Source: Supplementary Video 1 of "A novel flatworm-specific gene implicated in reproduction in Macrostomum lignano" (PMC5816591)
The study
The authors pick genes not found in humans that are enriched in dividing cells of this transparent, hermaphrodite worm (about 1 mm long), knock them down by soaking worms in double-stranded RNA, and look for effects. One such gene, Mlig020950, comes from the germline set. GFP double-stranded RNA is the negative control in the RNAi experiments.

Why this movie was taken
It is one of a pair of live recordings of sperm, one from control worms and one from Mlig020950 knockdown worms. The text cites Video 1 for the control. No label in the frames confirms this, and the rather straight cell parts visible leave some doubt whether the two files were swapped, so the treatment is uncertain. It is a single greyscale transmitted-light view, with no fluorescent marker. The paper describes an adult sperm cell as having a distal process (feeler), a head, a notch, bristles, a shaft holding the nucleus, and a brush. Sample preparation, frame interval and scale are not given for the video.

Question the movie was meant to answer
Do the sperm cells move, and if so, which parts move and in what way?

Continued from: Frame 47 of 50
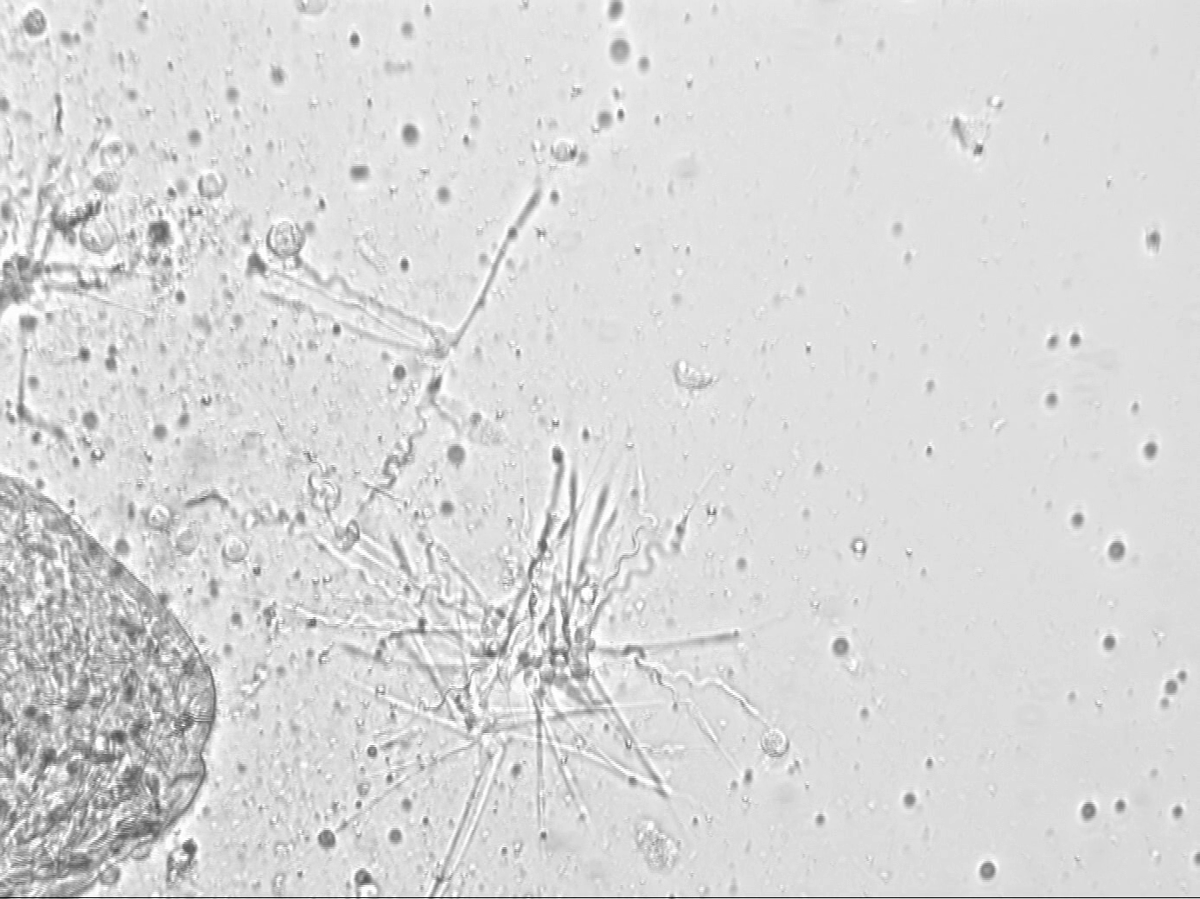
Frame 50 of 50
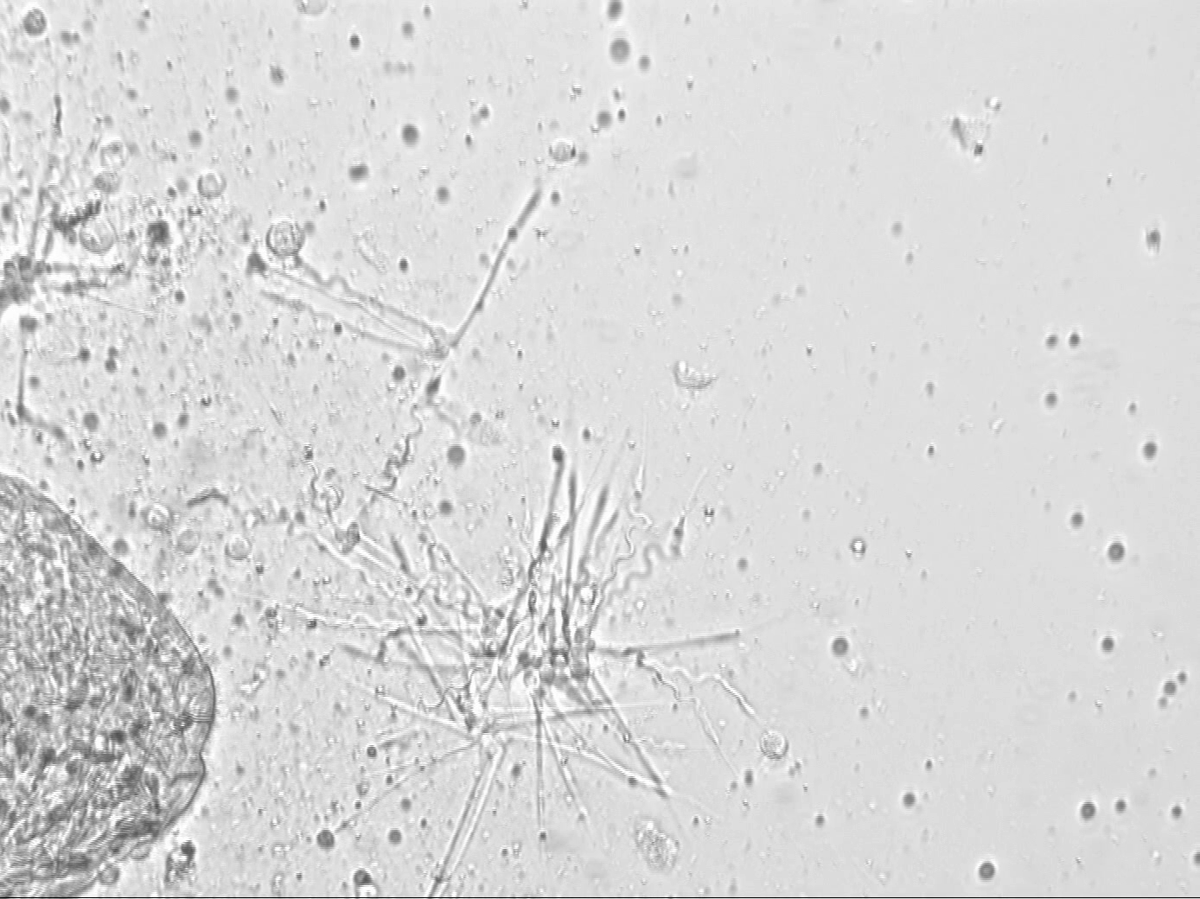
The sperm are still bending in place as the movie ends, and the changes are small and local. The worm-side strand opens the upper part of its loops into a smoother arc over these few frames, while the lower loop stays at the same base. The strand below the isolated junction only adjusts its small bends, and the short dark segment beside the junction tilts further back, so its earlier pivot has largely undone itself. The fine process across the strand's other end lies close to the angle it had at the start. The process leading to the round vesicle changes its bends slightly.

Across the movie, the thin, probably feeler-like processes coil and uncoil independently, while most stiff parts hold their shape. On the far-side wave train, bends formed behind the straight tip and travelled slowly toward the rosette, which Brownian motion alone would not produce. Local sliding or twisting of cortical microtubules remains a plausible cause, with elastic recoil possibly contributing. The sperm show no fast flagellar beat and no swimming: the rosette creeps only slightly, as some loose particles do. Entanglement or cell links could prevent travel. These cells therefore have flexible, changing processes, but this recording alone cannot tell control from knockdown.

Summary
*Macrostomum* sperm combine stiff parts with flexible ones, and here bending is concentrated in the flexible parts. Other work describes these sperm as lacking a conventional flagellum and carrying microtubules beneath the membrane. Sliding or twisting of these microtubules could drive the bending, but that is my guess. Only frame numbers are available, so no rates per second can be given.

At frame 1 the cells form a rosette beside the worm. Spermatids normally stay in clusters of four [PMC2795745], so this is several clusters or tangled mature sperm. By frame 7 a process on the far side of the rosette from the worm pays out slack loops and grows by about a fifth end to end. From then to about frame 40 new bends form behind its straight tip, and bends travel about one wavelength toward the rosette. After frame 26 the waves deepen and the tip draws back. From frames 19 to 33 the strand below the isolated junction spreads its coils, then regathers them by frame 40; its worm-side neighbour tightens from frame 19 to 33 and then stays gathered. A straight end in the rosette's fan swings upright between frames 7 and 19. A dark segment near the junction pivots around frame 31 and largely returns by frame 50. The rosette does not swim.

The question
Mostly yes. The sperm move: thin, wavy processes, probably feelers or the body behind them, bend, coil and uncoil at different times and partly reverse. Frames 1, 13, 26, 40 and 50 show this best. Most stiff parts keep their form, and a few change angle (frames 7 to 19 and 26 to 50), apparently carried passively. In one process the bending is a slow wave running from the tip toward the rosette; a wavy process at the isolated junction measured in the same way stays still. This favours active bending, because flow or Brownian motion would not move bends steadily one way. I see no fast flagellar beat and no swimming, although links or entanglement could prevent travel. The parts cannot be named with certainty. In the companion recording most cells lie singly and hardly change shape, but its label is equally unconfirmed, so the pair does not settle the treatment.

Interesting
1. The far-side process lengthens and then shortens by about a fifth (frames 1 to 13, then 26 to 50), while its traced length falls by only about 6% during the shortening. Deepening waves therefore explain most of the shortening better than tilt out of focus. Feelers are thought to help anchor sperm [PMC10478486], and a feeler that waves from tip to base could pull itself into tissue. Confidence is moderate. Three-dimensional imaging would measure its true length, and blocking ATP production would test whether the wave is active.

2. The round vesicle moves throughout, mostly sideways around the rosette and only slightly away from it. A process swings to point at it by frame 13, but the vesicle was already moving at much the same pace before that. It moves more than the particles beside it, so attachment to the process's end filament is possible but unproven. A membrane dye and gentle displacement with a micropipette would test it.

3. One of the parallel processes at the isolated junction is wavy yet changes little throughout, while its neighbour strand recoils. A resting helical shape may therefore be separate from active bending, or this cell may be stuck to the vesicle at its end, or dying. Confidence is low. Tubulin labelling and a viability dye would help.

